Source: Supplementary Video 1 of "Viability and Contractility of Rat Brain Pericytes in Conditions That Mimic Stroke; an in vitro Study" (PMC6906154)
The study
The authors culture primary pericytes from the brains of 1 to 2-month-old Sprague Dawley rats, expose them to oxygen glucose deprivation (OGD), and measure viability, cell shape and motility. For the imaging, the same cells are filmed in a 37°C incubation microscope before and after OGD, with no filming during OGD itself.

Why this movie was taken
It illustrates the raw behaviour behind the shape and motility measurements, using a small connected group of pericytes in sparse culture (below 50% confluence). No treatment is stated for this clip; it is probably a control recording, but this is unsure. Single-panel greyscale transmitted-light view (probably phase contrast), with no fluorescent marker. The text on the first frame is a file name and an image-processing step (debris removal), so the images have been processed. Control recordings in the paper were taken at one frame per 5 min for 15 h; whether this clip keeps that interval is not stated. No clock or scale bar is visible in the frames supplied.

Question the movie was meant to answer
How, if at all, do the outline, processes and position of cultured pericytes change over time?

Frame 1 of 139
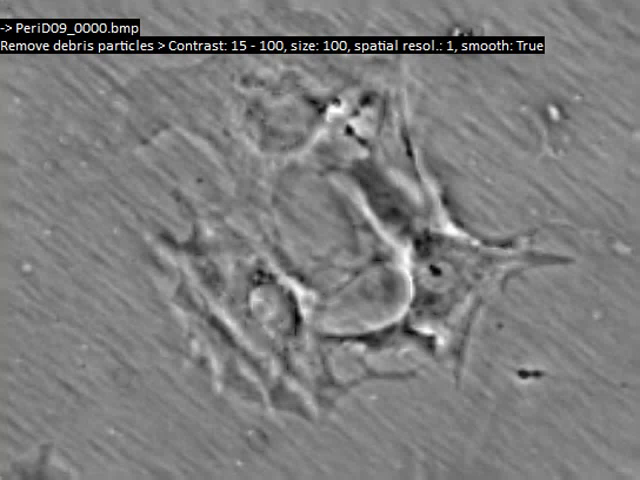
Brain pericytes are contractile mural cells that normally wrap capillaries inside the basement membrane, their processes gripping endothelium and helping to set vessel diameter and stabilise the blood-brain barrier. Here they have no vessel, so they spread on a flat substrate. In other cultured mural and mesenchymal cells, actin polymerisation pushes thin lamellae outward, integrin adhesions anchor them, and myosin II pulls against those anchors; shape reflects the balance. The recording asks how far that balance shifts outline, processes and position in cells probably left untreated, the baseline against which OGD effects would be judged.

At the start the cells are attached, well spread and in contact, with none of the widespread rounding or blebbing expected of dying cells. One cell, with a probable nucleus and dark nucleolus, draws out tapered processes joined by inward-curving edges, the shape expected when a contractile cortex pulls between fixed adhesions. The opposite flank of the group ends in several short points, while a neighbour spreads a broad, faint sheet. Thick, phase-bright cell borders enclose smooth central areas, probably bare substrate, though very thin lamellae could also look like this. Cell boundaries overlap, so I cannot count the cells confidently, and one still frame cannot show which edges are advancing or retracting.

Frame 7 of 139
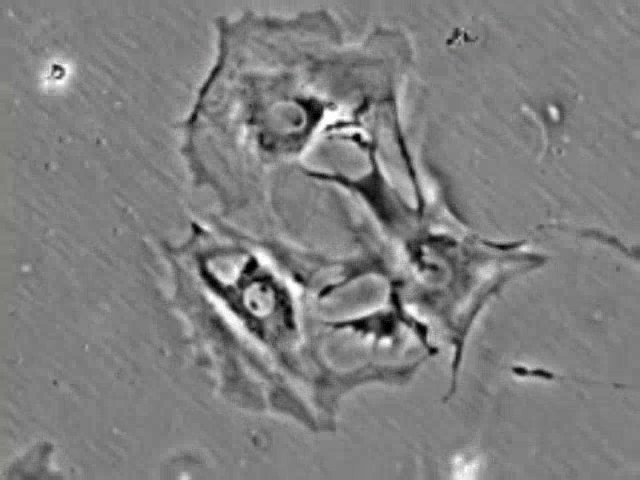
The pericytes remodel their edges while their bodies stay almost in place: protrusion and withdrawal happen at once in different parts of the same group. The cell with the broad sheet pulls in its outward-pointing corner, whose tip darkens and thickens before the margin shortens into a blunt, dark-rimmed edge. That sequence fits loss of adhesion followed by myosin-driven recoil, though myosin is not visible here. Facing it, the neighbour's short process also darkens and withdraws to a small point, and the cell with tapered arms shortens its outermost one.

Meanwhile, a thin, slightly darker sheet appears along one side of the central clearing and spreads across it, probably an actin-driven lamella covering bare substrate. The smaller oval clearing beside it also shrinks.

Three nuclei are now distinguishable, so the group contains at least two cells and probably three; their sudden clarity after the first frame is mostly focus. The nuclei barely shift, so this is shape change rather than migration.

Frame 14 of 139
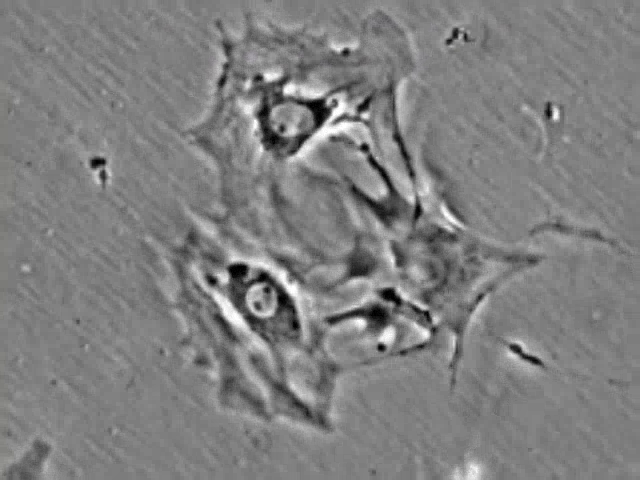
Contraction now outweighs outward spreading in the upper pericyte, though its adhesions do not all release together. Its nearly straight outer flank holds at first, then bows inward between a few points that stay put. The upper margin breaks into spikes, probably retraction fibres left at surviving adhesions as the sheet between them recoils. Meanwhile its dark, thicker cytoplasm gathers into a compact zone around the nucleus, which hardly moves.

The lower pericyte compacts too: the pale pocket beside its nucleus closes and its dark outer corner withdraws early. The web along the group's lower edge thins to a fine strand still attached at both ends, as expected of tissue under tension. The third cell loses a short side process but keeps its longest arm. Beyond that arm, another cell's process, or a swelling of a long shared one, advances along a fine fibre that was already present at the start and comes close to the arm by about frame 10.

Inside the group, the smaller oval clearing closes and the central one narrows without closing, while the upper one lengthens as the strands around it shift. So contacts rearrange but persist, with no blebbing to suggest death.

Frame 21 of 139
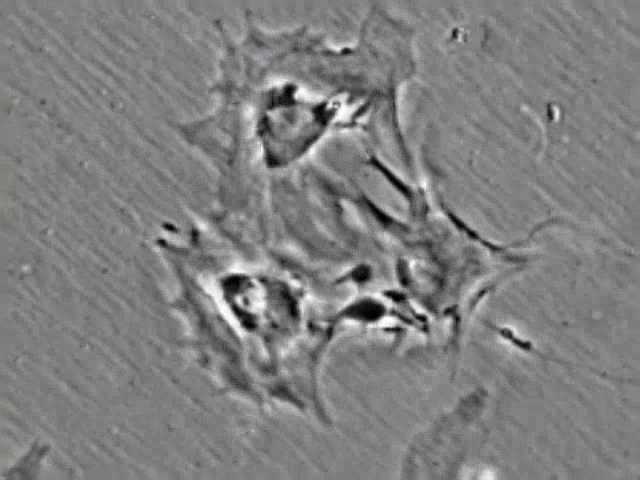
A fresh cell now migrates toward the group, while the resident pericytes keep contracting in place. A broad, grey front, probably another pericyte's lamella, enters from below and advances frame by frame over bare substrate, far more than any resident nucleus shifts. Whether it is attracted or just wandering cannot be told.

Within the group, the fine strand spanning the lower edge disappears early, leaving short spikes, as expected if a tensed fibre let go. Nearby, dark cytoplasm rounds into compact, teardrop-shaped swellings, probably slack processes thickening as they recoil. The lower pericyte's bottom margin withdraws, leaving one corner tethered as a thin curved fibre, and the third cell's arms thin. The process that had approached the third cell from outside also thins back to a fine, beaded fibre by about frame 20, without a lasting thick contact.

The upper clearing becomes a narrow slot between straightened strands, and parallel streaks appear across the central one. That suggests a thin sheet covers much of it, folded or stretched by tension. The dark spots on the lower pericyte's outer corner arrive suddenly, probably as drifting debris that stuck, so they are not evidence of contraction.

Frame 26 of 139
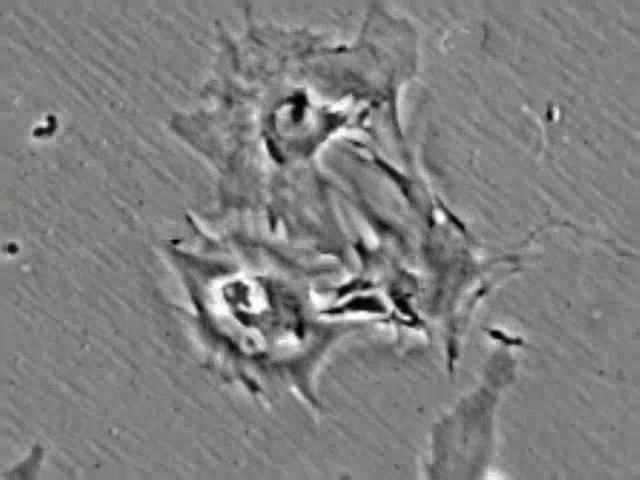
The lower pericyte keeps compacting, and its tension now shows at the seam with the upper cell. From about the midpoint, parallel pale ridges appear where its upper margin borders the upper cell's thin sheet, while a new spike is left near its outer corner. These are probably folds or strands stretched between surviving adhesions. A thicker halo gathers around its nucleus, and its lower, tethered corner shortens.

The upper pericyte partly relaxes: its dark perinuclear cytoplasm thins, perhaps by flattening, and its outer point creeps outward instead of recoiling. The two teardrop swellings are drawn into angular wedges, so they are now under pull, no longer slack. The third cell's downward process sharpens and darkens.

The newcomer narrows into a slender leading extension pointing at the third cell, while one flank draws in. It reaches a dark fragment, which has lain on a fine line near the third cell since the start, but has not touched the group. The corner spots stay as a close pair until they merge into one mark in the last frame, so they are still attached.

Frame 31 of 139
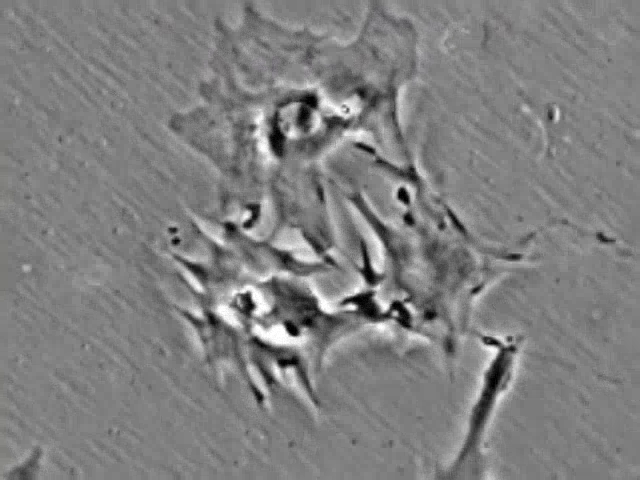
Tension at the seam between the lower and upper pericytes now seems to exceed what their contact can hold. The pale ridges there vanish first, a smooth rounded patch takes their place, and a bright, angular gap then opens beside it. This supports reading the ridges as strained strands or folds. The rounded patch lasts several frames and could be a membrane bleb, a local swelling that contractile pressure can cause in living cells, or a relaxed fold; it does not by itself signal death.

The lower pericyte also draws in its outer margin between fixed points, leaving longer, separate spikes as probable retraction fibres. Dark strands toward the third cell gather into a compact, star-shaped knot, so that link survives.

The newcomer stops advancing. Its flanks collapse steadily into a narrow, dark cord while its tip stays at the fragment, as expected if contraction thickens a process still anchored at its end. The upper cell barely moves, and most new dark spots are drifting debris.

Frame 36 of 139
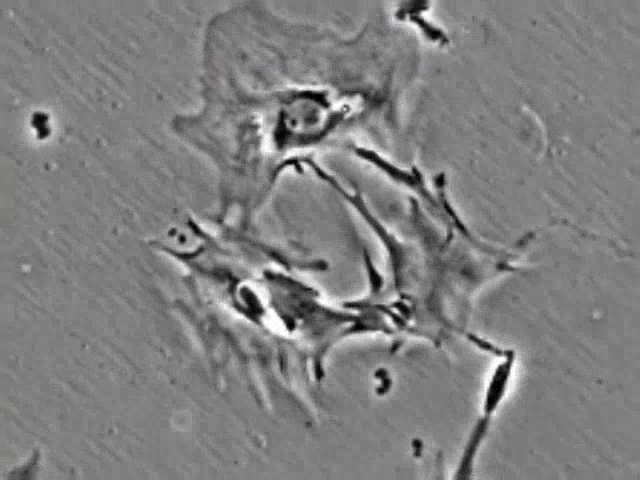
The strained seam now gives way: the upper pericyte's tongue toward the lower cell detaches and recoils. The angular gap widens, the tongue darkens and shortens to a wedge beside a rounded bulge at its base, then crumples into a bright clump against the cell body. Within two more frames the clump settles into a thin arch continuous with the third cell's strand. Fast shortening followed by smoothing fits released tension, with slack cytoplasm then reabsorbed, though no motor is visible. The lower cell keeps a blunt finger ending free in the enlarged clearing. The rounded patch merges with that clearing, so it was more likely an opening than a bleb.

The group stays joined along its flanks. The upper cell's spiky margin fills into a smoother lamella, probably renewed spreading, and the lower cell's spikes fade into a thin ribbed fringe.

The newcomer's tip now appears linked to the third cell through the dark fragment, which is drawn out into a spindle within one continuous strand and shifts toward the third cell. It therefore carries tension, as a remnant of a cell process would, although debris stuck to the strand could be pulled the same way. Behind the tip, the newcomer's process pinches behind a spindle-shaped swelling.

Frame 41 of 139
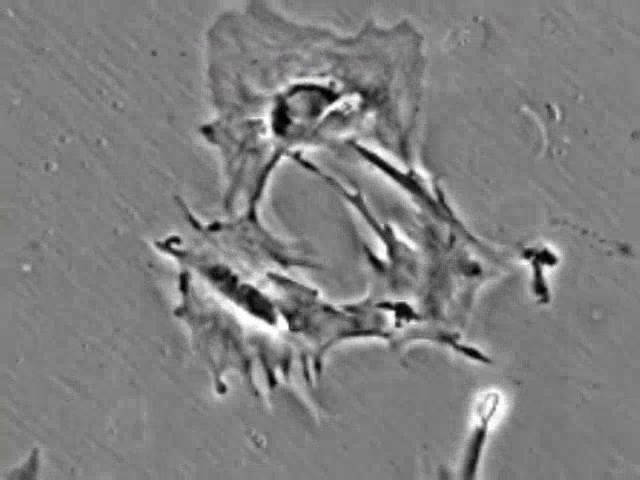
The newcomer's fine link to the third cell fails. Its spindle-shaped tip turns phase-bright and bulbous first, meaning thicker and more rounded, then a gap opens within about a frame and both ends draw apart. The fragment that formed the bridge stays with the third cell and is pulled in as the dark end of a free spike, while the newcomer's tip stays a bright bulb. This fits a tensed tether letting go at the newcomer's end, with the released cytoplasm rounding up. In colliding neural crest cells, tension builds across the contact before they separate (PMC5988567); something similar is possible here. The contact was therefore brief and weak.

Within the group, load seems to shift to the remaining strands. The upper pericyte's thin arch straightens into a taut, dark strand down to the lower cell's seam, and the third cell's outer border smooths into a straight cable. Its inner strand later detaches from the lower knot, leaving a blunt end. The lower cell's free finger fades, probably flattening or being reabsorbed.

The upper cell draws in one outer corner while its far lamella spreads into a clearer, pointed margin. The lower cell's lower fringe breaks into darker, separate spikes, reversing its earlier smoothing. The nuclei hardly move.

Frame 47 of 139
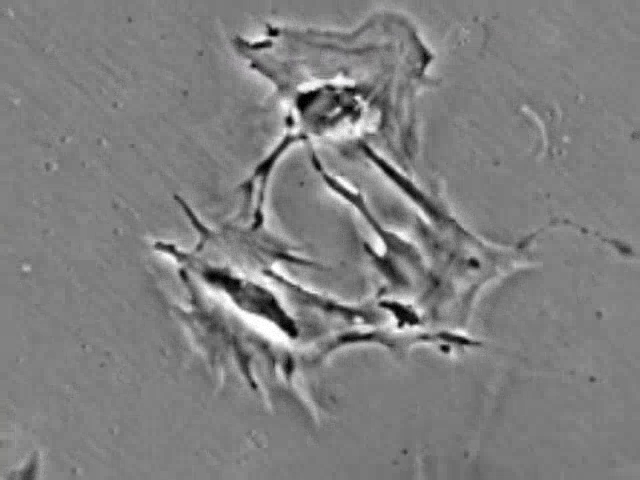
The upper pericyte abandons its flank on the lower cell's side and shifts its body away from it, the first clear nuclear displacement in the group, by about half a nuclear width. Its outer corner withdraws first and the sheet beneath it collapses into two thin strands that still reach the lower cell. The flank higher up then recoils, leaving dark tips at probable surviving adhesions. The halo around the cell body brightens as cytoplasm thickens there, while the opposite corner holds and edges slightly outward. That asymmetry resembles rear release in a polarising cell, but contraction around uneven adhesions would look similar. The middle strand bends as its upper end is carried along, so it may have lost some tension.

The newcomer's bulb rounds up and retreats out of view within about four frames, leaving faint lines, probably retraction fibres. This supports a failed tether, although rounding of the whole cell cannot be excluded because its body is out of view. The fragment from the old bridge remains as the tip of the third cell's spike, so it is firmly attached; only the separate dark clump drifting past that cell is loose debris.

The lower pericyte's tongue sharpens into spikes in the clearing, and its fringe withdraws at the outer corner.

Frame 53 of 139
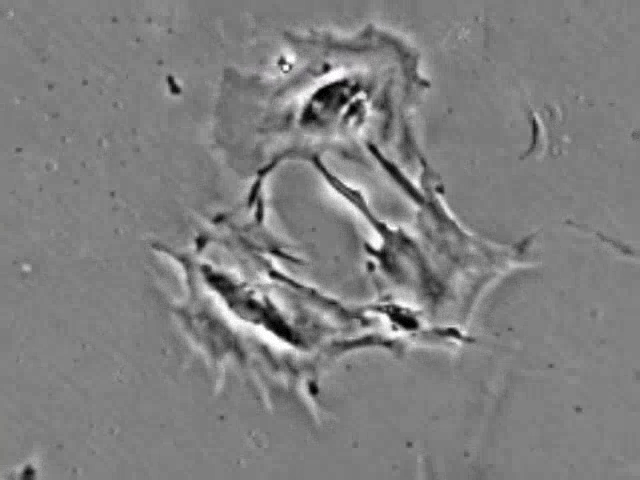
The upper pericyte re-spreads over the flank it had just abandoned. A thin, even sheet emerges beside the cell body about midway through the interval and widens steadily, probably an actin-driven lamella, while the bright halo around the nucleus dims as thick cytoplasm flattens. The nucleus does not return with the sheet: it keeps its recent displacement and edges slightly further from the lower cell. Rear release therefore moved the cell body lastingly, but the old rear then protruded again instead of staying quiet, so no stable front-rear axis formed. Spreading and withdrawal still coexist in this cell: the dark outer tips above the new sheet first gather into one, then abruptly disappear in the last frame, consistent with adhesion loss and recoil.

The cell's inner margin rounds into a smooth arch over the clearing, its ends continuing into strands that hold, as expected of an edge tensed between anchors. The lower pericyte draws in its free side spike, leaving compact dark tips, and its lower fringe shortens slightly. The third cell's beaded arm fades near its base, probably thinning towards breakage.

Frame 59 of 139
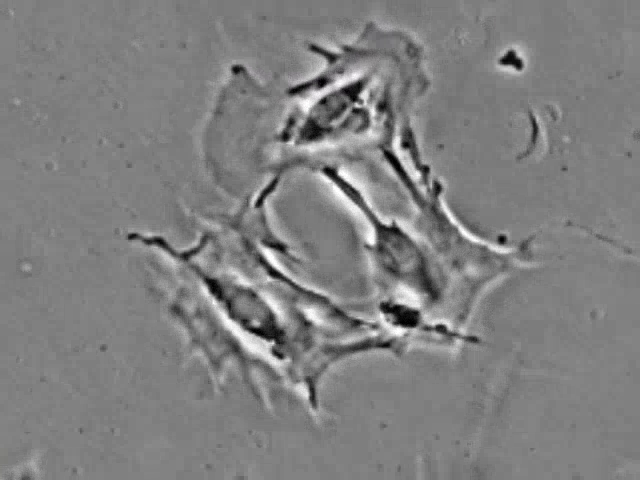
The upper pericyte keeps its new sheet while contracting the margin beside it, so protrusion and recoil become sharply divided within one cell. The sheet rounds into a fan and creeps outward and toward the lower cell, probably by continued actin assembly at its edge. From the second frame its border with the upper flank bows inward, leaving a pointed corner whose tip later darkens. The flank then retracts stepwise into dark spikes, as expected when an edge recoils between surviving adhesions. The opposite flank also narrows, leaving a beaded border. The nucleus hardly moves.

At the seam, the two short strands merge into one, and a smooth rim links its base to the lower cell, probably a thin sheet spreading between them. The contact is remodelled, not lost.

The third cell's beaded arm remains continuous, so my expectation of breakage was wrong. Its nucleus and the lower cell's look clearer, through flattening or focus. The lower cell's outer corner suddenly lengthens in the last frame; attached debris could mimic this.

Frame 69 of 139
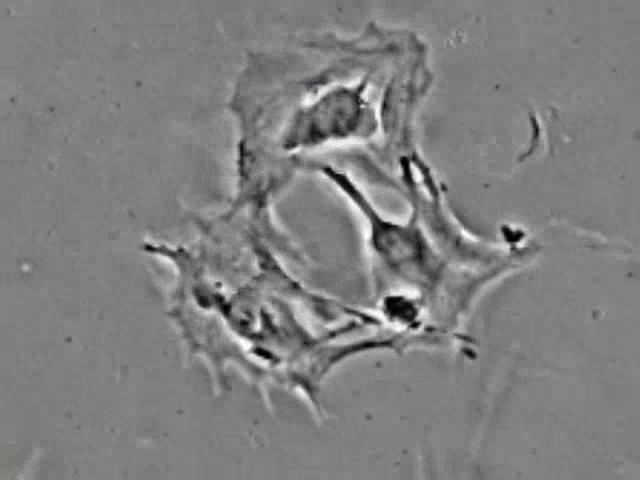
The upper pericyte replaces a tensed strand with a spreading sheet at its seam with the lower cell. The strand's lower end comes free first, then within about two frames it recoils into a dark clump against the upper cell body, which is gradually reabsorbed. The fan-shaped lamella meanwhile fills that corner and meets or overlaps the lower cell's rim, so contact probably persists.

The same cell re-covers its retracted upper flank: the dark spikes disappear by mid-interval and a thin lamella fills the notch, as if surviving adhesions served as footholds for new protrusion. Dark perinuclear material thins around a nearly stationary nucleus, suggesting flattening. The fan's outer margin then darkens and, late in the interval, draws inward into a straighter edge, so contraction has moved to a different side.

The lower pericyte's dark perinuclear cytoplasm becomes granular and patchy, with pale crescents partly obscuring its nucleus, perhaps from flattening or vacuoles. Its outer corner withdraws, then a shorter dark tip returns. The dark clump at the third cell's corner is drifting debris.

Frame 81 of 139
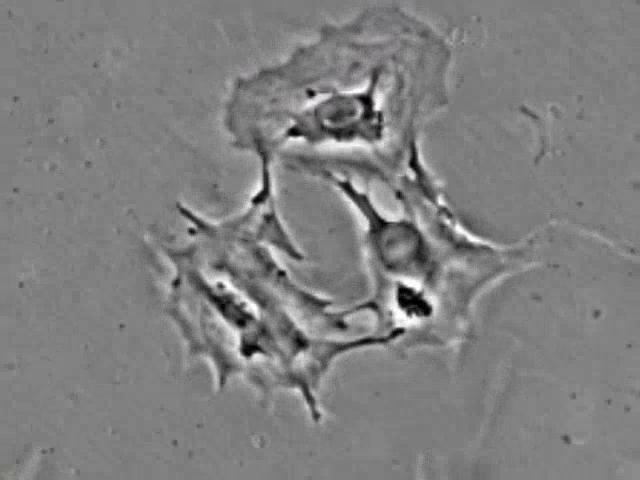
The upper pericyte becomes more polarised. Its far margin spreads into a broad, thin lamella with a scalloped edge, probably actin-driven, while the sides facing the group narrow into necks. At the lower cell's seam, the fan-shaped sheet I described last time splits into two dark strands by mid-interval, then gathers into one taut cord, so the contact survives but now rests on a tether. The nucleus barely shifts, so this could precede migration or simply be local remodelling.

The lower pericyte loses its pointed process to the dark clump beside the third cell: the tip frees early and recoils. Another link lower down holds and becomes forked. Its upper flank bows inward, leaving a spike, and its tongue in the clearing repeatedly darkens and fades. Dark granules align along its long axis within a halo, hiding the nucleus; cytoplasmic compaction fits, though stress cannot be excluded.

The third cell's nucleus clears, through flattening or focus. The clump stays put, so it is either attached debris or condensed cell material.

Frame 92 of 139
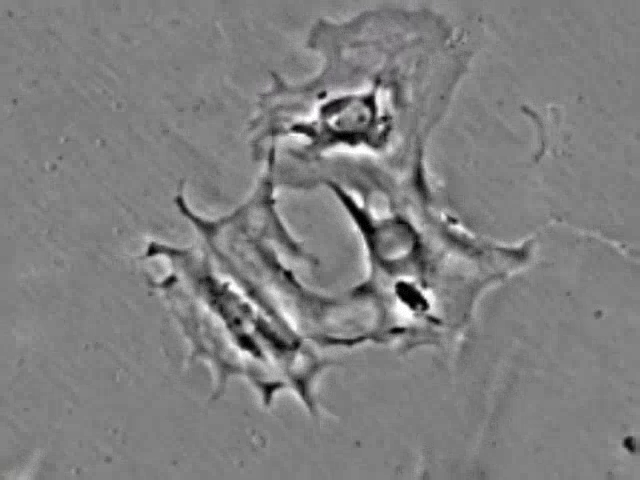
The upper pericyte withdraws half of its far lamella while extending a new sheet into the clearing, so its protrusive activity moves around the cell within one short interval. The flank above the tether darkens at its rim, then retracts stepwise into a rounded notch with spikes left behind, as expected of myosin-driven recoil between surviving adhesions. The opposite lamella holds and creeps slightly outward, and the nucleus shifts slightly toward it. This weak bias makes local remodelling likelier than the migration I raised.

From about frame 83, a thin grey front crosses the clearing's upper end, probably an actin-driven lamella. The tether holds: its dark thickening moves upward and fades as the lower cell's margin spreads along its base. The lower cell's tongue also flattens, and its forked link with the third cell becomes a smoother bridge.

The third cell's inner strand thickens as the opening beside its nucleus shrinks. Its outer arm gathers into a dark tip at the base of the fine fibre that has run outward from it since the start. The lower nucleus briefly reappears among granules, which weakens the case for cell damage.

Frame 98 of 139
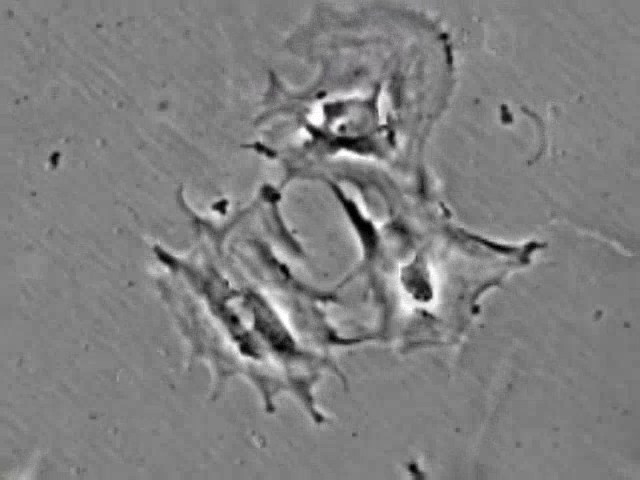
The upper pericyte trades its narrow tether to the lower cell for a broader connection. The tether breaks into two short segments by frame 93, and each end draws back within about another frame. The grey lamella above the clearing, however, still reaches the lower cell's blunted corner. Release therefore does not separate the cells, probably because the sheet already shared the load; the clearing's squared end rounds into a smooth arch and narrows slightly.

The upper cell's far lamella changes sides again: its outer corner withdraws and rounds while the opposite margin advances over part of the notch, around a nearly stationary nucleus.

The third cell's outer arm lengthens and darkens as the flank below bows inward. Its nucleus loses contrast while the adjacent clump broadens, becomes grainier and gains a wider halo. This favours condensed cell material over debris, though defocus or stress remains possible.

The lower pericyte closes the pale patch at its outer corner into a tapered process and extends a lower spike. The dark pieces arriving late along cell edges are probably drifting debris.

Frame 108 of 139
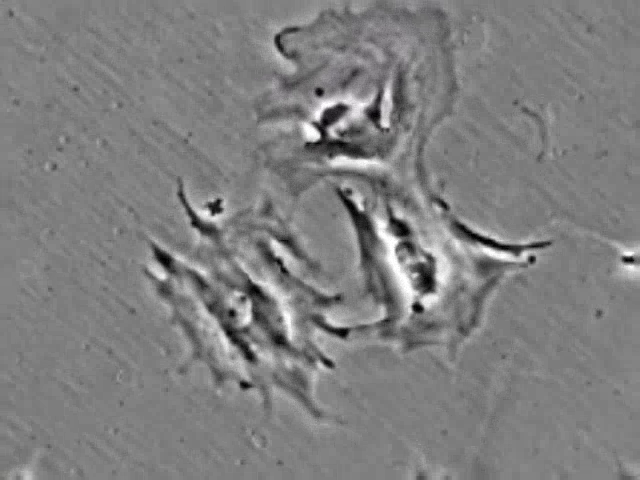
The third pericyte compacts into a spindle beside its inner strand. Within about two frames its dark clump lengthens into granular cytoplasm with a strong halo, and an oval outline, probably the nucleus, later shows within it. The clump is therefore most likely cell material, not debris.

Its bridge to the lower cell's tongue thins to a line, then disappears between about frames 100 and 101, joining much of the two clearings. Contact persists along the bottom rim, which darkens and narrows, probably because it now carries more tension.

The upper cell spreads instead: its spiky notch fills with thin lamella, another faint sheet widens toward the lower cell, and the far corner pushes out until its rim darkens and curls, perhaps as a ruffle. Its nucleus shifts only slightly, toward the clearing.

Outside the group, a phase-bright process comes in along the fine fibre beyond the third cell's arm, nearly reaches the arm by frame 103, then retreats; no firm contact forms. That fibre was present at the start, before the newcomer appeared, and the newcomer left on another side, so this is probably a different cell. Near where the newcomer left, a dark process tip appears from below and withdraws; it could be the newcomer or another cell. The lower nucleus, with nucleoli, is clear again, further weakening the case for damage.

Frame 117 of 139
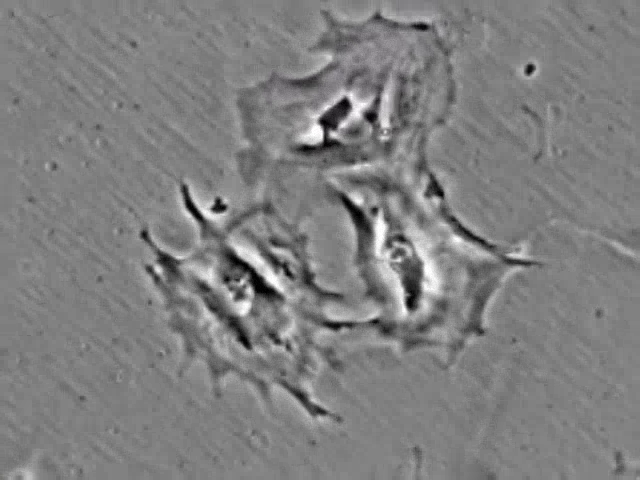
The upper pericyte closes in on the lower one by spreading, without moving its nucleus appreciably. Its thin sheet widens over the head of the clearing by about frame 113 and then meets or overlaps the lower cell's upper margin, so their contact broadens. The halo along its cell body thins, suggesting that thick cytoplasm flattens as the sheet spreads. Its far margin does the reverse: the dark curl disappears by frame 113, probably a ruffle resorbed, and the edge is then drawn into scallops between pointed corners, as expected of contraction between adhesions.

The lower pericyte smooths its upper border into an arch, while its outer flank bows inward and leaves two dark tapered arms. Dark cytoplasm gathers beside its nucleus, which turns granular late, through compaction or focus.

The third cell's granular body narrows, and its thick outer arm thins and straightens. The rim joining it to the lower cell holds. The bright process beyond that arm withdraws from view by frame 111 and only the long-standing fine fibre remains, further evidence that no firm contact formed.

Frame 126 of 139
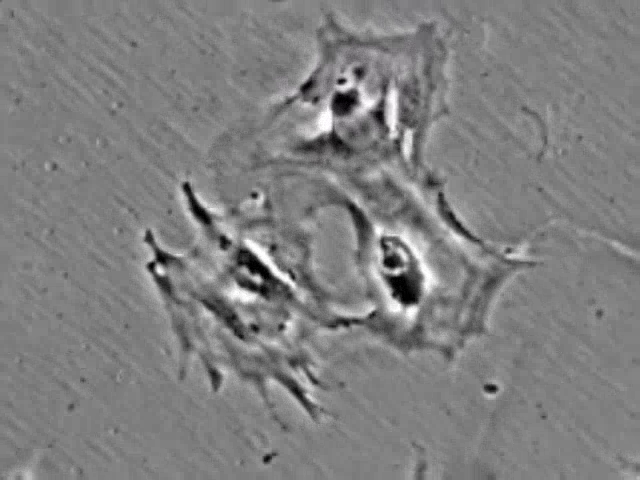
The pericytes recoil at their outer edges while the central clearing keeps roughly its reduced size. The lower cell's dark inner rim briefly forms a spike, then fades by about frame 121 as its small process in the clearing disappears. A flat lamella spreads there, probably actin-driven, but the opening hardly shrinks further, so the sheets around it are near balance. Curved bands above it may be contractile actin arcs or overlapping cell margins.

The upper pericyte pulls its top scallops into one inward-bowed edge by frame 121. Its side corner then collapses, leaving a slanting border, while the thin sheet beneath creeps outward. Recoil and protrusion thus remain neighbours around an almost stationary nucleus. The late dark spots could be drifting debris or thickened cytoplasm.

The third cell's granular body broadens into a compact oval with a stronger halo, reversing its narrowing, and its outer arm shortens at the seam. The bottom rim holds. The lower cell's outer fringe draws back between sharper spikes, probably retraction fibres.

